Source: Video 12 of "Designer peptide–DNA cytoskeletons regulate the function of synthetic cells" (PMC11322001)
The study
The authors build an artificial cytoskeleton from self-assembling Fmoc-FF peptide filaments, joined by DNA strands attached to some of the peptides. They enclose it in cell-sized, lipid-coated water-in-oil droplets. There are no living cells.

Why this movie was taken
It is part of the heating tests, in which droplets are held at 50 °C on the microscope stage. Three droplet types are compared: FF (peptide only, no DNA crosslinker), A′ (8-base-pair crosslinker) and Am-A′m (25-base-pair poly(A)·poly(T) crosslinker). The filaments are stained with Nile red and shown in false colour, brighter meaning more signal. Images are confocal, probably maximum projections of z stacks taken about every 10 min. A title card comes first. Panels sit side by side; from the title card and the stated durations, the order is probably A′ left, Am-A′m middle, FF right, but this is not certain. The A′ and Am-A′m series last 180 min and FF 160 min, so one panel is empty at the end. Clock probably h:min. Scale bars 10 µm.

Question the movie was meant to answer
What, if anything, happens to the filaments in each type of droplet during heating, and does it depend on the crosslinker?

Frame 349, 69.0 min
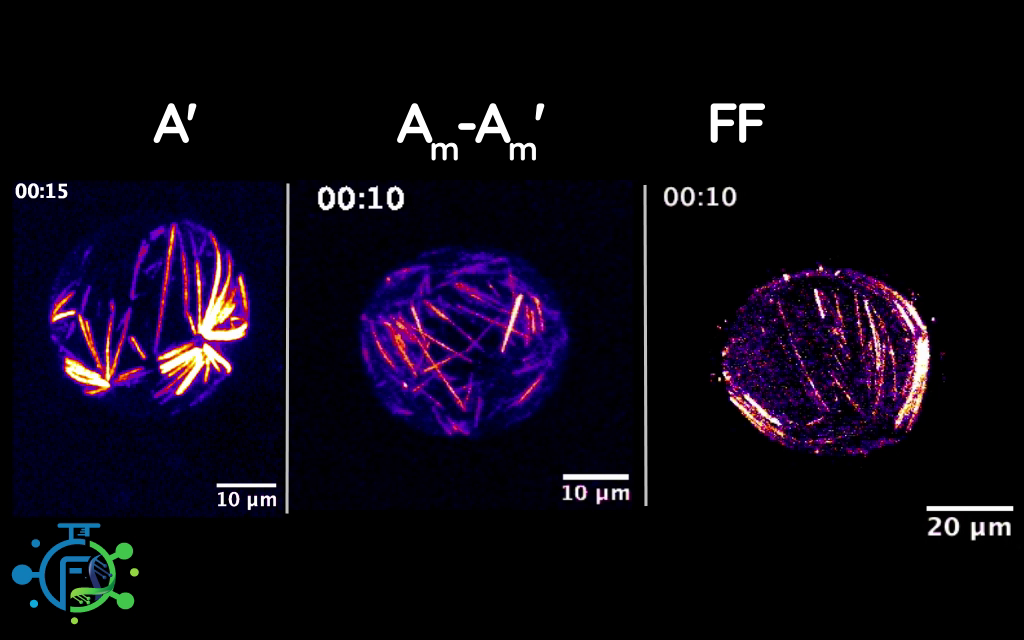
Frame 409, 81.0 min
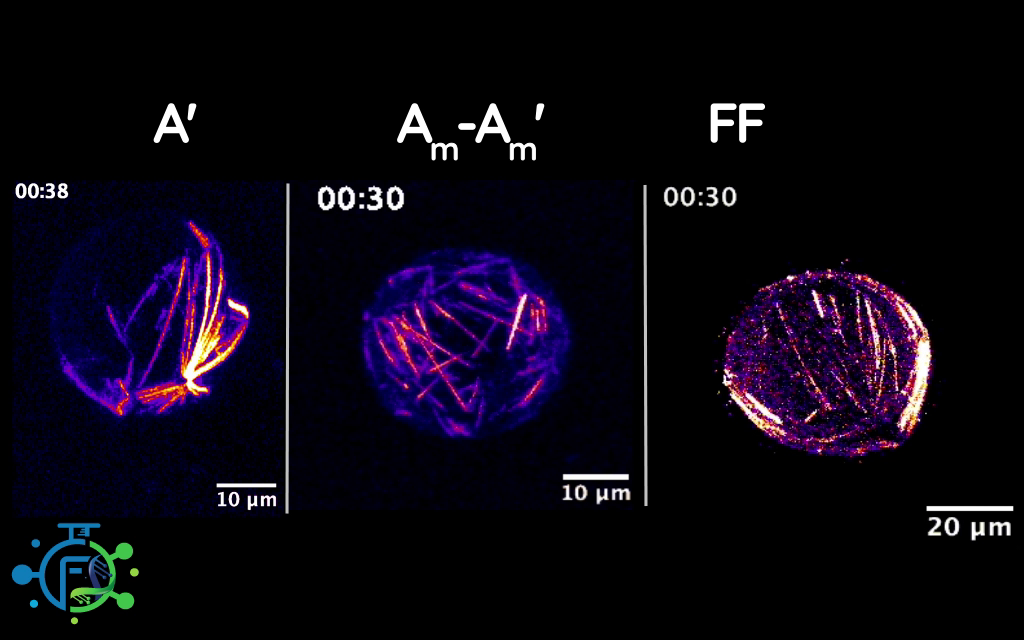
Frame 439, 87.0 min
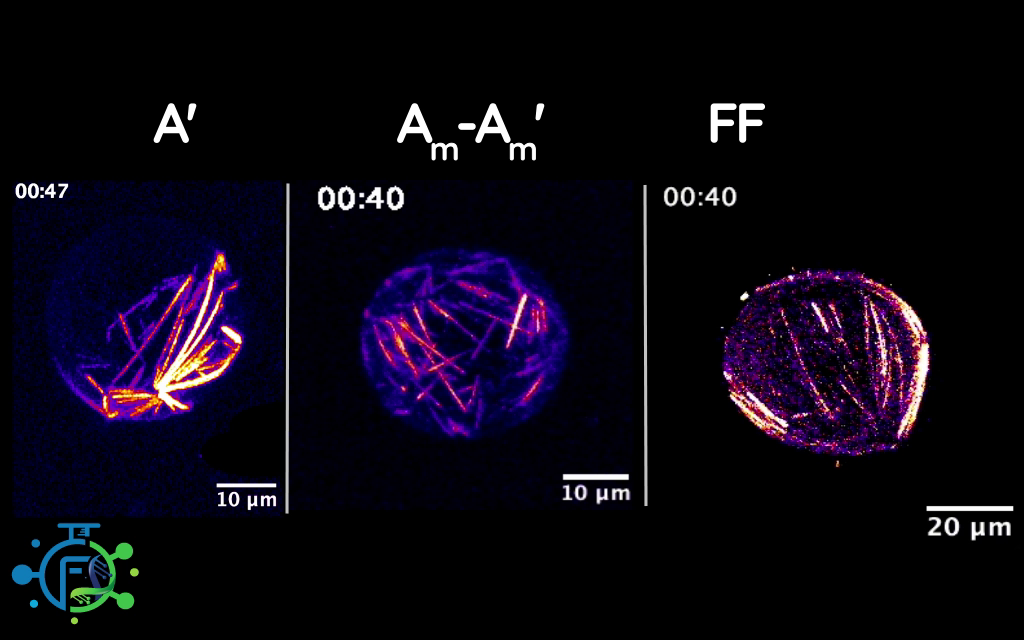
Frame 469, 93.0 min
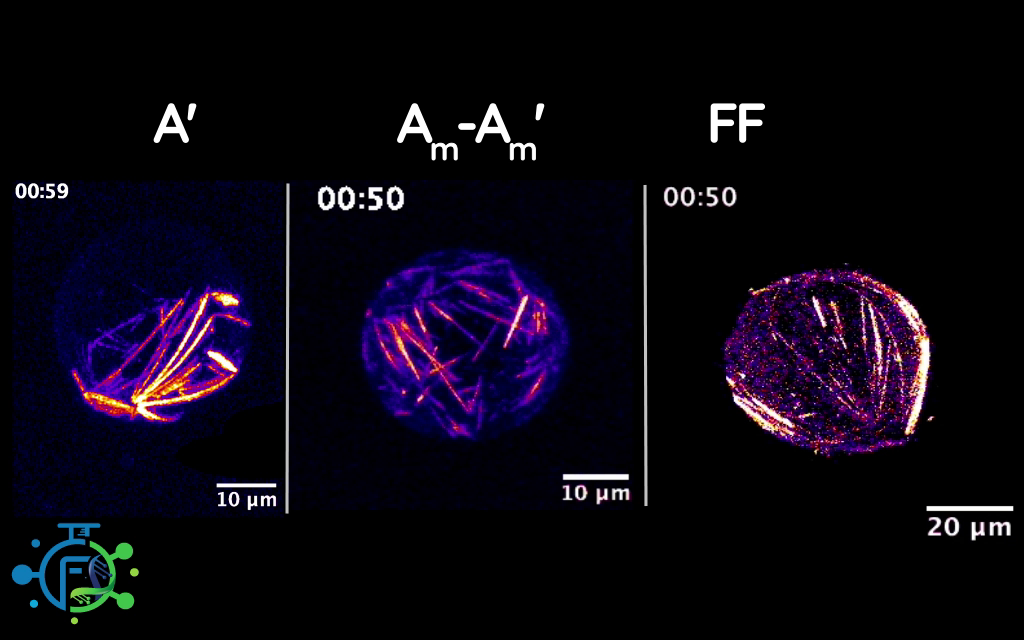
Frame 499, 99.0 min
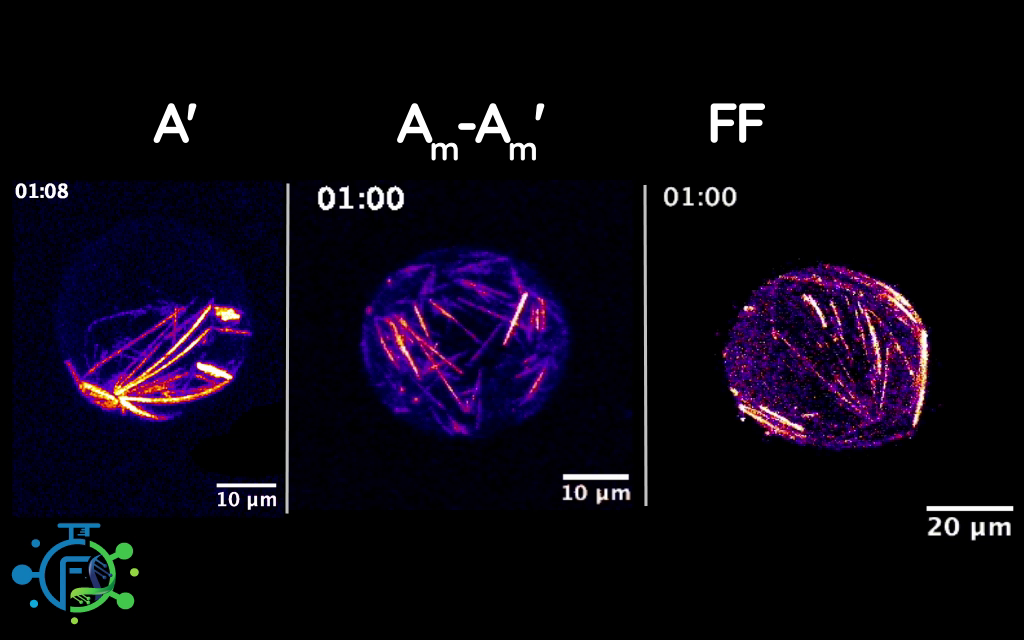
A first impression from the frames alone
Two A′ foci approach each other for nearly three hours and almost merge. Seen: by rough reading against the scale bar, the projected gap falls from about 17 µm at 0:15 to 9 µm at 0:47–0:59, 5–6 µm at 1:34 and 4 µm at 3:00. The approach slows with time, and the stretch between the foci becomes one bright bar. The notes treat the early approach mainly as tilt. However, the rod and bundles swing back and forth over the same period, whereas this gap shrinks almost steadily, which simple rocking does not readily explain. Inference: passive zippering or sliding of loosened filaments may fuse two asters without motors, once the 8-base-pair links can open and re-form. A slow net roll of a rigid assembly remains the main alternative.

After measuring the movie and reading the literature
Apparent merging of foci is mostly projection
In one heated droplet two star-shaped filament clusters seem to drift together, but the network is turning like a ball and the late 'second cluster' is best read as the end of the first cluster's own bundle, so fusion is not shown.

Not testable here: the raw z stacks, the small aster beyond the limb, and an unheated control. Everything below is one droplet unless stated.

A heated A′ droplet carries a large aster and a smaller one. Their projected separation falls from 17.7 µm at 0:15 to 5.9 µm at 1:18, then stays at 4.3-6.0 µm. The numbers agree with the first reader, but the approach lasts about an hour. Absolute lengths may be about 25% too large, because the scale bars of the movie and figures disagree.

Two effects explain most of the fall. First, the network turns. Four landmarks on the large aster's side fit one rigid rotation of 66° with 0.42 µm error. Its right-hand bundle lengthens in projection as the left side shortens, although the fit needs that bundle's end to begin on the far side. Registration without landmarks gives a similar total, but its null is high.

Second, the measured object changes. The small aster reaches the limb by 0:38. From 0:59 the only point left to follow is the tip of the large aster's own left fan, which is visible separately from 0:15. That tip fits the rigid body with 0.53 µm error; the reader's combined track gives 0.98 µm. The 'bright bar' is this fan.

Rotation alone is not enough. Carried rigidly, the small aster should still be 13-14 µm away at 1:08, not 6.9, and it is 6-8 µm off its predicted position from 0:38. Either the track has switched, as I argue, or it really moved. Its angle to the large aster is 62°, 62° and 56° while it is identifiable, so little approach is seen; a sideways shift is likely.

A second A′ droplet speaks partly against my reading. Two front-facing asters there come from 53±3° to 34±3° apart while two other angles hold. They do not merge. Real local rearrangement therefore probably occurs in A′ shells, in keeping with the paper's report of translocation and clustering.

The paper shows this droplet in Fig. 6b and Supp. Fig. 42b. Most of its A′ cross-correlation loss falls before 15 min, which I could not fit, so I make no claim about what rolling adds to that plot. Supp. Figs 43-45 remain unopened. Passive contraction by crosslinkers is known elsewhere (PMC8319318, PMC10940629).

Conclusion: fusion of two asters is not supported; the apparent merging is mostly projection and a change of identity, about 75%.

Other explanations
1. Real approach or fusion by zippering or sliding. For: S is 6-8 µm off the rigid prediction from 0:38; measured gap is half the rolled prediction at 1:08; motion in droplet a. Against: angle M-S is 62°, 62°, 56° while S is identifiable (0:15-0:38); the bar pre-exists; F fits rigidly; no merging in droplet a. Fusion about 5%; large real approach without fusion about 12%.
2. Roll plus a modest real shift of S (6° or more). Compatible with the best explanation; about 60% as an added component.
3. Drift, focus or z-range change. Translation was removed by circle fits and 0:00 excluded; it does not make one side shrink while the other lengthens. About 3% as main cause.
4. Saturation merging nearby spots: contributes to the bright bar only.
5. Landmark error: 0.03 R jitter changes the predicted gap by about 0.5 µm, but wrong identity is not covered by jitter.

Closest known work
PMC11322001 (source, opened) is nearest: same droplet; reports translocation and clustering. Left as new here: only that, in one droplet, most apparent focus merging is projection of a rolling network.
PMC8319318 (opened, passages): a non-motor crosslinker slides actin to maximise overlap and contracts bundles and rings; the proposed mechanism, in another system.
PMC10940629 (opened, passages): motor-free contraction of crosslinked DNA nanotube rings; rings, not asters.
PMC8478941 (opened, passages): motor-free peripheral actin asters in vesicles; no heating.
PMC8304737 (search listing only): droplet flow rotates an encapsulated cell; flow-driven.

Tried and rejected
Corrected from my first version: (i) rolling was said to contribute necessarily to the fall in Fig. 6b. Most of the A′ fall, to about 0.34, occurs by 15 min, the interval I had to exclude, so that claim is withdrawn. (ii) 'Video 6' should have read Video 4.
Treating the late point as a front-side S gives 62° to about 25°; rejected as an identity change. With S on the far side the angle is 43-56° from 0:38 to 1:34, so a real approach of some 10° is not excluded.
Separate left and right group fits (38° against 13°) are too weak on the left (correlation 0.65).
Am-A′m and FF registration: circle segmentation failed at some times, so no comparison between crosslinkers is claimed.
Droplet c of Video 14 was viewed but it deforms strongly and was not measured.

